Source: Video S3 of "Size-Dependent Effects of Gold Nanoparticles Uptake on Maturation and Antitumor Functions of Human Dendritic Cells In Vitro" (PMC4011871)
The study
The authors grow immature dendritic cells from human blood monocytes, expose them to 10 nm or 50 nm gold nanoparticles (GNP10, GNP50), with or without a maturation stimulus, and test uptake, maturation, calcium signalling and the ability to activate T cells.

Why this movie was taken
It belongs to a set of short calcium recordings of immature cells before and shortly after adding particles. Here live immature cells on poly-lysine-coated coverslips, loaded with the calcium dye Fluo-3 (brighter when calcium rises), were imaged 10 minutes after adding GNP50 (10 µg/ml); no maturation stimulus is mentioned. Single confocal panel in false colour; the unnumbered bar at left runs from dark/blue through pink and yellow to white, presumably low to high signal. Particles were also detected by scattered light in a separate channel; whether the small bright specks here are particles is not stated. The printed clock runs from about 101 to 401 s, about 1 s per frame; its zero point is not explained. Scale bar 25 µm.

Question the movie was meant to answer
What does the calcium signal in individual cells do over about five minutes, shortly after 50 nm gold particles are added?

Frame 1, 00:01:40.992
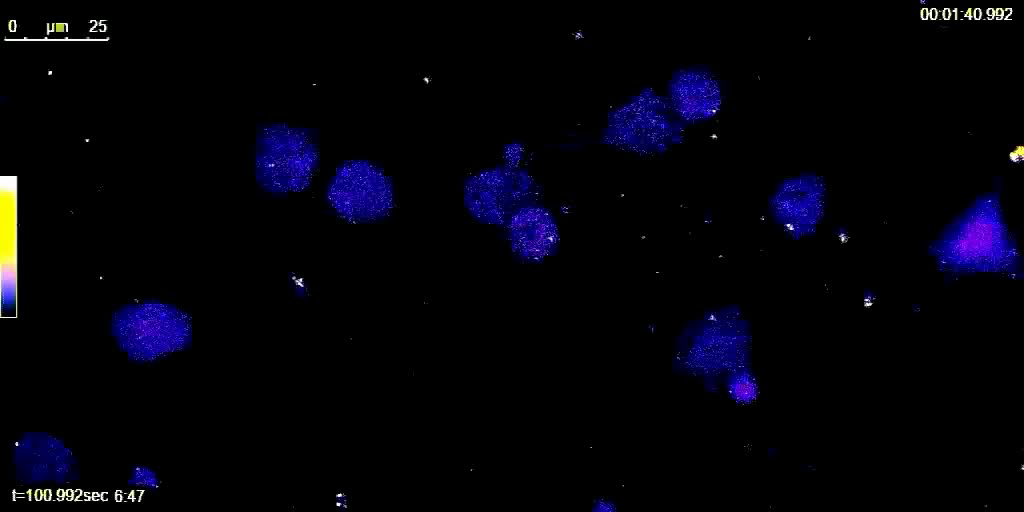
These are immature dendritic cells, sentinels grown from blood monocytes that continually sample their surroundings by endocytosis and macropinocytosis. As in other cells, pumps in the plasma membrane and endoplasmic reticulum normally hold cytosolic calcium near 100 nM. Receptor-driven IP3 can release the ER store, and store depletion then opens plasma-membrane channels, so a cell can answer a stimulus with a single spike, repeated oscillations or a sustained rise. Such signals can influence motility, uptake and maturation. The experiment asks whether contact with GNP50 engages this machinery.

At this moment most cells appear to be at rest: Fluo-3 is low and fairly even across their roughly 15 µm bodies, with no cell near the top of the scale. The cells already differ, though. The triangular, spread cell at the field's edge is brightest, especially centrally, and a small round body beside another cell is also raised. Either could hold more calcium, but Fluo-3 is a single-wavelength dye, so thickness or loading could explain it; only change over time will tell. The saturated specks between and against cells may be clustered particles or debris. With particles already present, this is not an untreated baseline.

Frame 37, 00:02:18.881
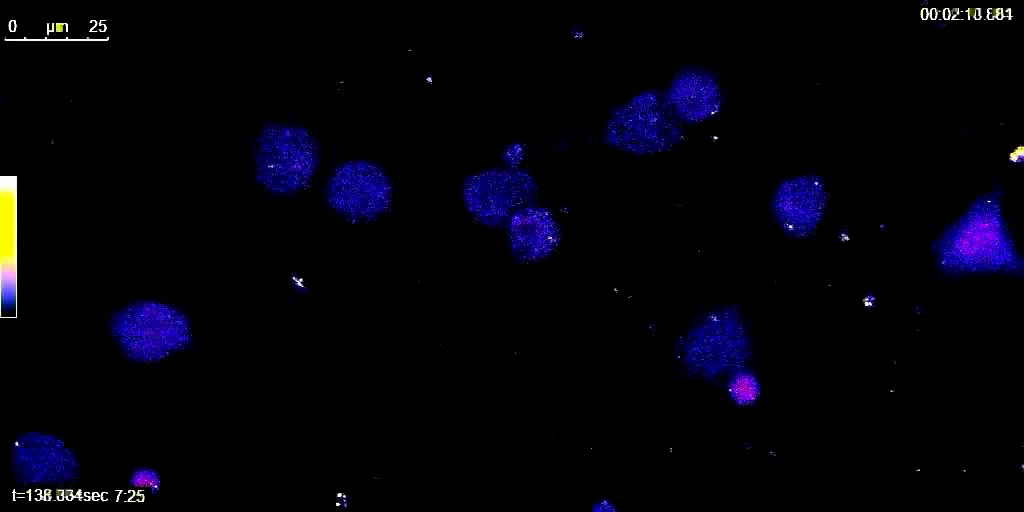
Calcium regulation breaks from rest in one small body, while most full-sized dendritic cells stay quiet. The body, roughly 6 µm across and near the dim cell at the field's corner, stays at its low opening Fluo-3 level until about 120 s. It then climbs within about 6 s, peaks near 128 s and is still raised at 139 s. A rise this fast without obvious swelling or shrinkage points to calcium rather than dye loading, probably store release, calcium entry or both.

The small body against the spread cell also brightens, but gradually, which strengthens the case that its calcium is raised. Both are much smaller than the dendritic cells and could be leftover lymphocytes, cell fragments or dying cells losing calcium control, so they may not report a dendritic-cell response.

Among the large cells, the triangular one is not static: its central signal swells by about a tenth to near 117 s, sags by about 125-132 s and lifts slightly again by 138 s, with its outline unchanged. Thickness cannot vary like that, so part of its brightness probably is calcium that rises and falls gently. Nothing here ties these changes to particle contact.

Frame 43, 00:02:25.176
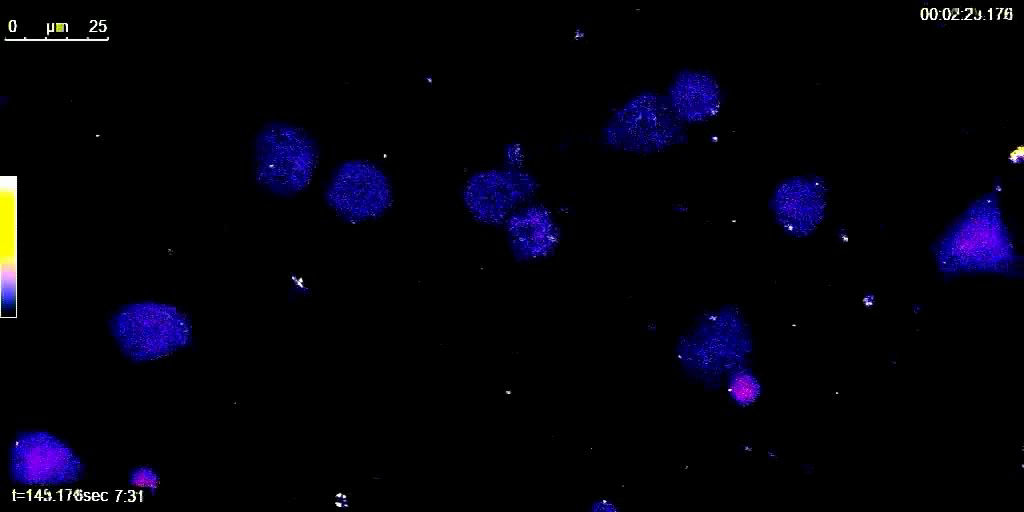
A full-sized dendritic cell now starts a strong calcium signal, the first seen here. The dim cell at the corner begins to lift off its resting Fluo-3 level at about 139 s, climbs steeply from 142 s and is still rising at 145 s. A slow start that turns into a steep rise, without a matching change in shape, fits local release building until it recruits ER channels across the cell, probably through IP3 receptors and perhaps followed by store-operated entry, though the movie cannot separate the sources. The signal is strongest centrally, where the cell is probably thickest and the nucleus may add dye signal, and no travelling wave is resolved at one frame per second.

The small body that jumped about 20 s earlier lies some 12 µm from this cell's edge and stays raised. A diffusible signal such as ATP could link them, but coincidence is equally possible. A bright speck at the responding cell's edge was there beforehand, so it does not identify the trigger. The other large cells show no comparable rise, so this is not a synchronous response.

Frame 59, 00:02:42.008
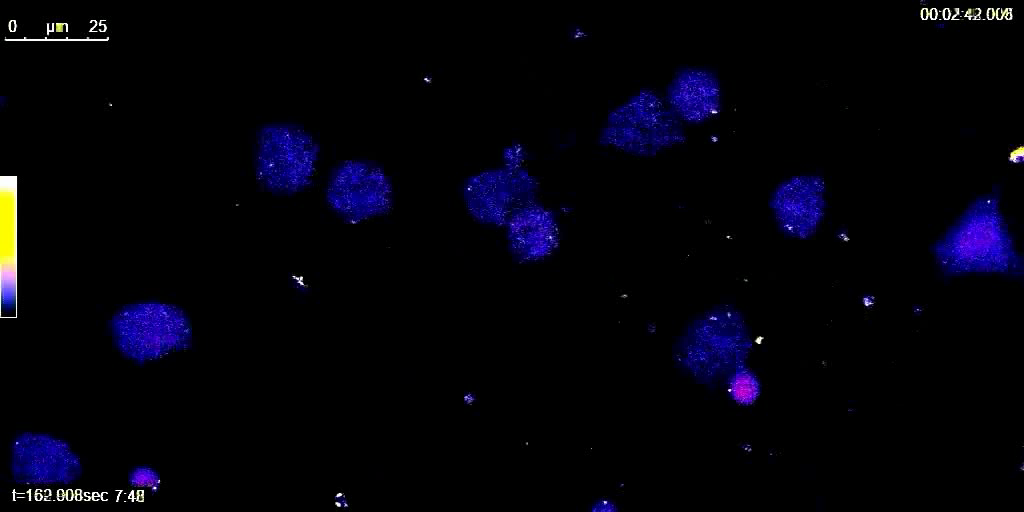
The corner dendritic cell completes the rise of its calcium signal and clears most of it. Fluo-3 peaks near 147-148 s, then falls more slowly than it rose; it passes half its height near 159 s and at 162 s is still somewhat above rest, with the outline essentially unchanged. A fast rise with a slower decay is what release channels closing while SERCA and plasma-membrane pumps clear calcium would produce. This recovery means the pumps still work, which argues against lasting membrane damage. It also suggests that any store-operated entry was brief or small, because nothing holds calcium up after the peak.

The nearby small body also fades, though it is still above its starting level, while the one against the spread cell stays raised. Their calcium handling therefore differs. A bright speck settles beside that spread cell by about 153 s and remains, yet the cell stays quiet. If it is a particle cluster, proximity alone does not trigger a spike within 10 s. The triangular cell's signal sinks by about a tenth, and the other large cells remain steady.

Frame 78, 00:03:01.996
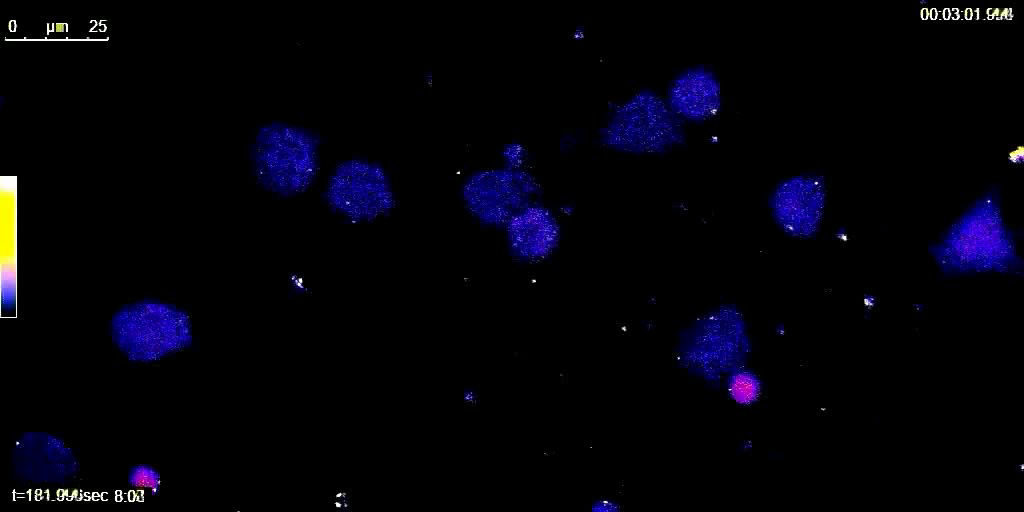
The corner dendritic cell finishes clearing calcium from its spike: its Fluo-3 signal keeps sinking until about 170 s, then stays low, slightly below where it began. From first lift to full recovery the transient lasts about 30 s. Its slow tail fits pumps working on a shrinking load while calcium-binding proteins and mitochondria probably release what they had taken up.

The small body nearby instead rises again, between about 172 and 176 s, and stays raised. A second rise from a partly recovered level suggests repeated release or renewed entry rather than one irreversible leak, though two rises do not establish an oscillation. The corner cell does not follow, which weakens the idea of signalling between them unless it is refractory. The body against the spread cell remains high.

The triangular cell swells again, by about a tenth around 171 s, and is sinking by 182 s. Its gentle rises now look recurrent, so calcium there probably cycles without reaching a full spike. The speck beside the spread cell is gone by 168 s, so it had not attached firmly, and its test of contact was brief. The remaining large cells show only frame-to-frame flicker.

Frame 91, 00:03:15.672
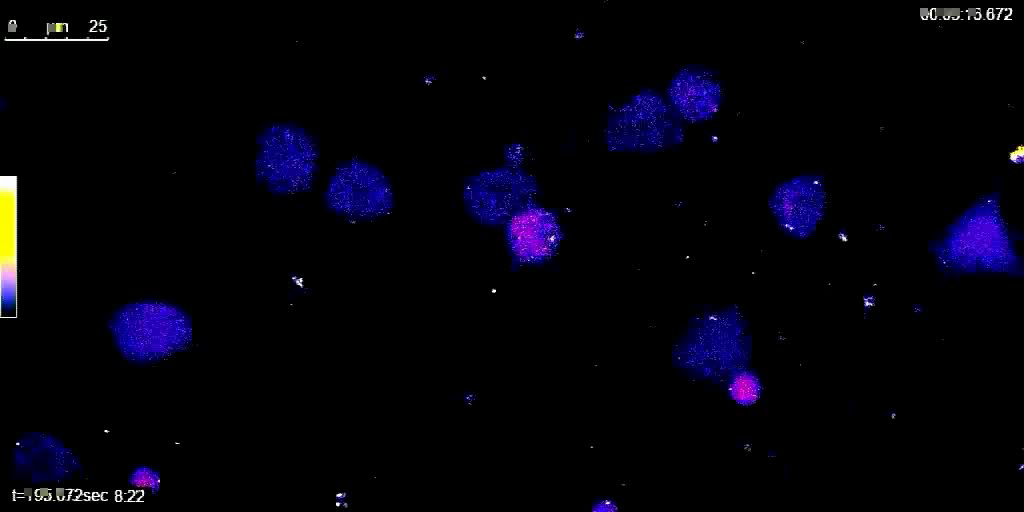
A second dendritic cell-sized cell now fires a calcium signal: the round member of the central pair, about 13 µm across. Its Fluo-3 signal edges up from about 181 s, climbs steeply between 187 and 191 s, is near its highest by 192-195 s and is still raised at 196 s, with little change in outline. That rapid onset again suggests ER store release, with calcium entry possible; whether it recovers like the corner cell is not yet known.

The rise is strongest on the side toward its partner, perhaps over the nucleus or thicker cytoplasm, and no travelling wave is resolved. The partner stays dim despite apparent contact, arguing against strong calcium spread between them. A speck is prominent at the responder's opposite edge from about 185 s, but specks have lain at that same place since the movie began, through more than a minute of rest. If they are particle clusters, contact there did not set the moment of firing.

Both small bodies remain raised. The triangular cell reaches its dimmest near 187 s and then recovers, and the isolated oval cell brightens by about a tenth. No other large cell spikes with the round one, so responses remain individual and asynchronous.

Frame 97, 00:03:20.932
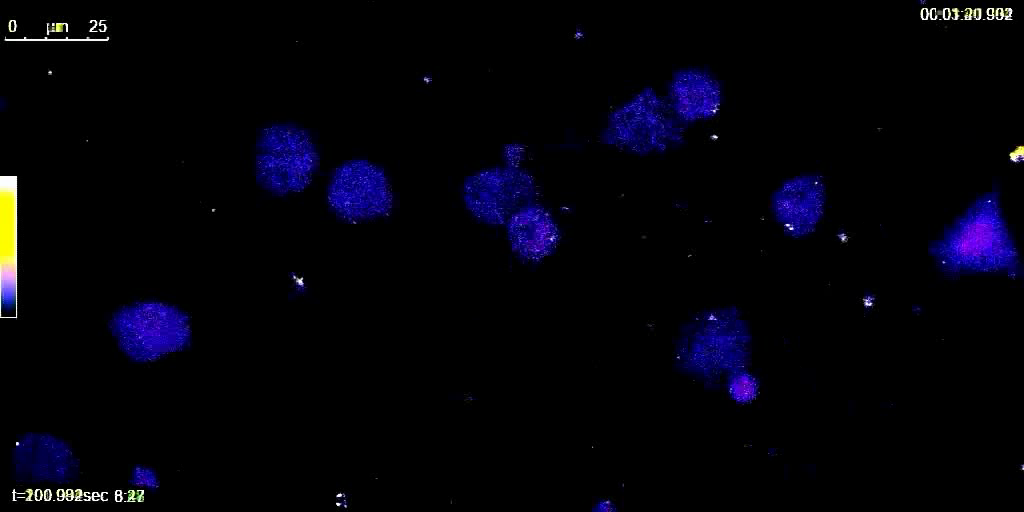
The central round dendritic cell passes its calcium peak: its Fluo-3 signal is highest near 192-195 s and has sagged by roughly a quarter of its rise by 199-201 s. Pumping has probably begun to outpace release, though the cell remains far above rest. Its partner stays dim.

A third small body, cut by the lower field edge, fires on its own, climbing steeply from about 196 to 199 s. It lies far from the other two bodies, which were already raised, so nothing points to a signal shared among them. The isolated oval cell remains about a tenth brighter than before, a rise too small and slow to call a spike.

In the last frame the round cell and all three small bodies appear to drop at once to their resting levels. This is not physiology: the frame replays the movie's opening image, with the opening time printed over the current one and each cell back at its level of 101 s. It therefore says nothing about recovery.

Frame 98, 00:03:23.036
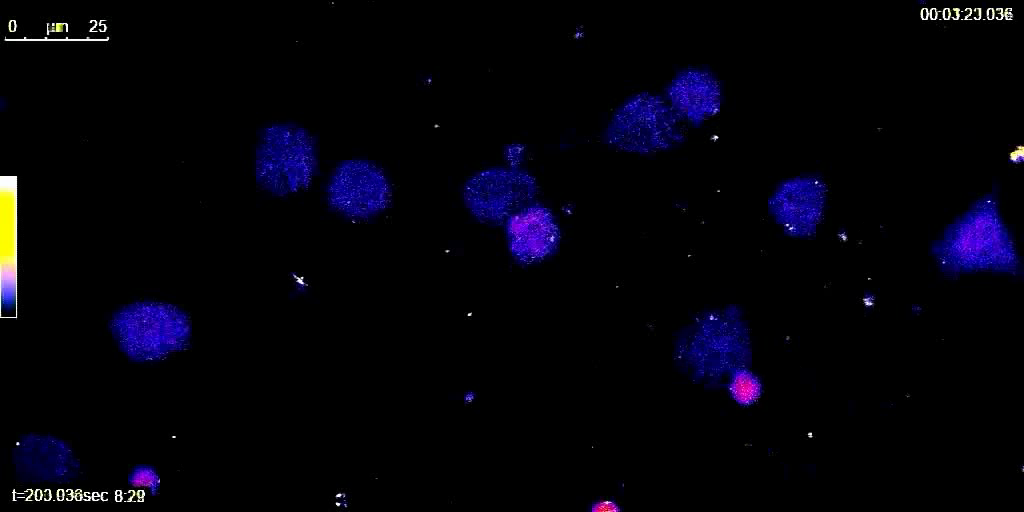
The round dendritic cell of the central pair is still in its calcium signal at 203 s, strongest toward its partner, but at a level already below its peak of about 194 s. The three small bodies (near the corner cell, against the spread cell and at the lower edge) are likewise at the raised levels they held at 200 s. Calcium in these separate cells thus continued undisturbed through the single misplaced frame between.

About 15 s after its onset, the round cell probably still balances store release, perhaps with some entry, against pumping. The corner cell had lost about half of its rise 16-17 s after its steep climb began, so this cell may clear more slowly, but that cannot be judged yet.

Its touching partner, the corner cell and the spread cell stay near rest, although the last two lie close to bright small bodies. Raised calcium thus remains confined to individual cells, with no sign of spread or of a shared response to the particles.

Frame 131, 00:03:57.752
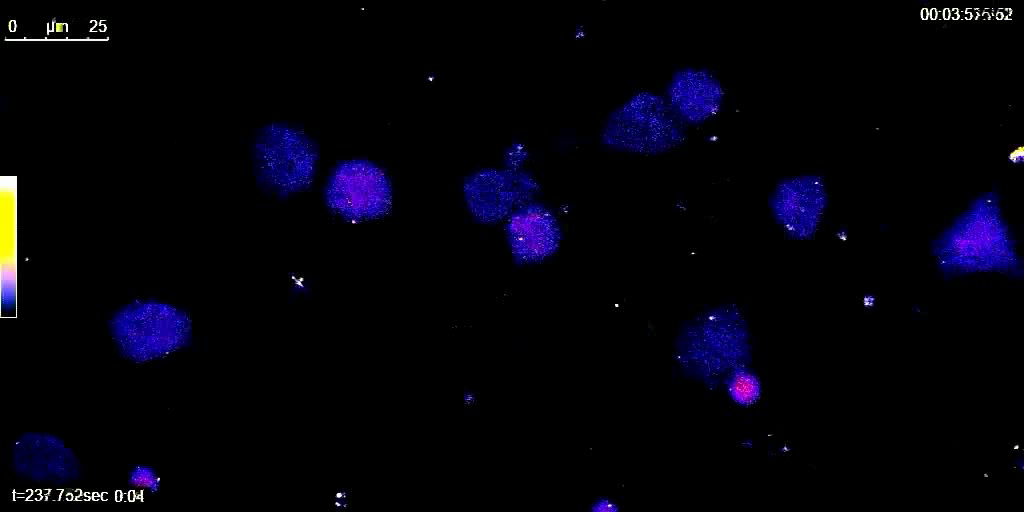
A third dendritic cell-sized cell starts a calcium signal: the round cell between the central pair and its oval neighbour. Its Fluo-3 signal drifts up very slowly from about 190 s, then climbs faster from about 232 s and is clearly raised by 238 s, strongest centrally, with no obvious change in outline. A creeping rise that turns steep fits calcium slowly sensitising ER channels until release feeds on itself, with or without entry. The speck at its lower edge was present for at least 25 s before the steep rise. If it is a particle cluster, contact did not trigger an immediate response, though a delayed one remains possible.

The round cell of the central pair does not simply hold its signal. It sags to under half of its rise by about 219 s, swells again to near 234 s and is still raised some 50 s after onset, well past the corner cell's roughly 30 s transient. A second hump on the first signal suggests renewed release or calcium entry overriding the pumps. Its partner stays at rest.

The lower-edge body fades from about 214 s, while the one against the spread cell stays high, so their calcium handling diverges too.

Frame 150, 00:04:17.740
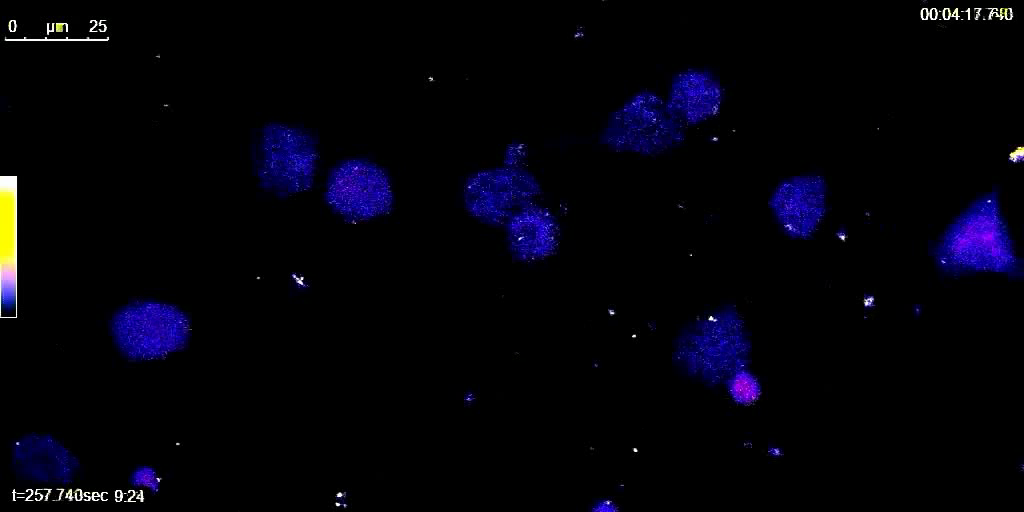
Two dendritic cells now clear their calcium, each on its own schedule. The round cell of the central pair comes off its second hump: Fluo-3 falls from about 236 s and is back at rest by about 248 s, ending a signal of about a minute. Its neighbour, the third responder, is still climbing as that decline begins, peaks centrally around 244 s, and has lost about half of its rise by 255 s; at 258 s it is still clearly above rest. Because the declines are out of step, they must be set within each cell.

Pumps have probably overtaken release or entry in both cells, and such recovery argues against lasting membrane leak. Specks remain at both responders, so if these are particle clusters, continued contact does not keep calcium raised.

The triangular cell shows another slow swell, its clearest yet: its centre brightens by about a fifth from 231 to 250 s, then begins to fade. This cell evidently signals repeatedly, but in shallow waves rather than spikes. The small body near the corner cell fades, while the one against the spread cell dims only slightly and stays raised.

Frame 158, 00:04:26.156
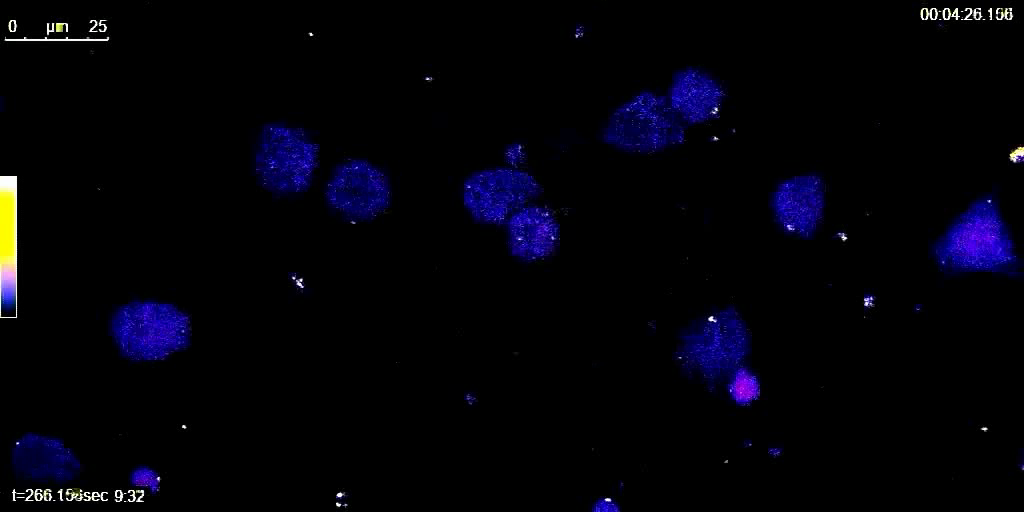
The third responder, the round cell beside the oval one, finishes clearing its calcium. Its Fluo-3 signal was still raised over the cell centre at 258-259 s, fell through 260-263 s, and settles by 265-267 s at a dim level, lower than before its spike, with its outline unchanged. Counted from the steep rise, its transient lasted about 35 s, close to the corner cell's, again with a slow tail. As calcium nears rest, pumps probably work more slowly, while calcium unloading from buffers and mitochondria prolongs the decline. The lower resting level may mean that pumps stay more active after a spike, although some dye bleaching or loss could contribute.

The speck at this cell's edge stays put throughout, so if it is a particle cluster, its continued presence neither prevents recovery nor triggers a second spike within these seconds.

The central round cell only flickers around its recovered level, the triangular cell's swell goes on subsiding, and no new dendritic cell fires. The small body against the spread cell stays raised without affecting that cell, which suggests a lasting imbalance between calcium supply and removal in the body itself.

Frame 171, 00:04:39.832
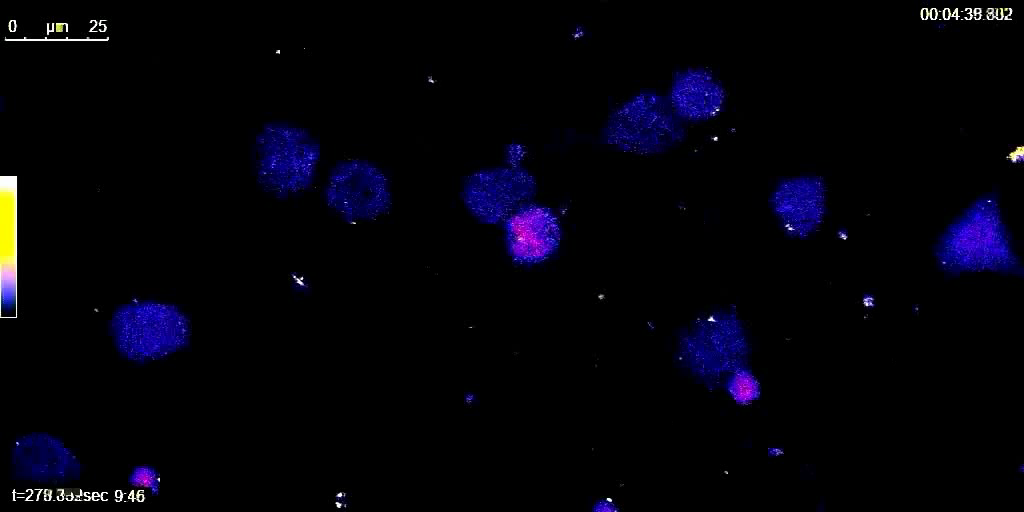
The round dendritic cell of the central pair fires again, the first strong repeat by a dendritic cell here. Its Fluo-3 signal is near rest at 268 s, rises steeply between about 271 and 277 s, and is still at its height at 280 s with little change in outline. To respond again about 20-25 s after recovering, it must have working release channels and enough calcium back in its ER, if the ER is the source.

The signal is again strongest on the side toward its partner, which fits a fixed release region or simply the nucleus or thicker cytoplasm. The partner brightens only faintly, by about a fifth, around 265-278 s. That small rise peaks before the round cell's steep climb, so it is not spread from it; whether the partner nudged its neighbour cannot be told from one coincidence.

No new speck clearly settles on the cell before onset, so a fresh particle contact is not needed to explain this. In non-excitable cells generally, repeated signals arise from IP3-driven store release, with the store refilled through store-operated channels [PMC12151228]. This could be such a cycle, though two events about 85 s apart do not establish a rhythm. The triangular cell dims steadily, and the other dendritic cells stay near rest.

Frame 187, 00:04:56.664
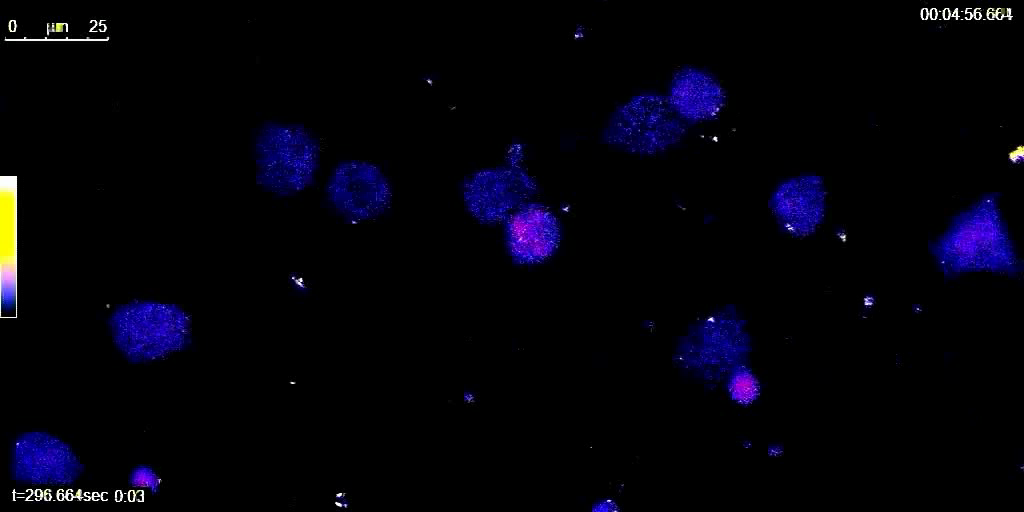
The round dendritic cell of the central pair sustains its second calcium signal instead of clearing it. Its Fluo-3 signal remains raised from 280 to 297 s, at most slightly below its earlier level, with its outline unchanged. More than 20 s after onset, release or entry is still nearly matching pumping, and without the early sag of its first signal. Its partner stays dim.

The corner cell, quiet since its early spike, is starting a second signal: it creeps up from about 285 s and is steepening by 295-297 s, at about twice its resting level and brightest centrally. This slow foot before a steeper rise resembles the onset of its first signal, but lasts longer. The small body nearby is raised at 280-292 s and is now dimming, so the two are not in step.

Two slower rises run alongside. The round cell of the other touching pair brightens gradually by about a quarter from 272 to 297 s, and the triangular cell turns upward after its dimmest point near 286 s. Both fit mild release or entry that never becomes a spike. Specks appear at the isolated oval cell's edge without a clear spike; if they are particles, such brief contact is not sufficient.

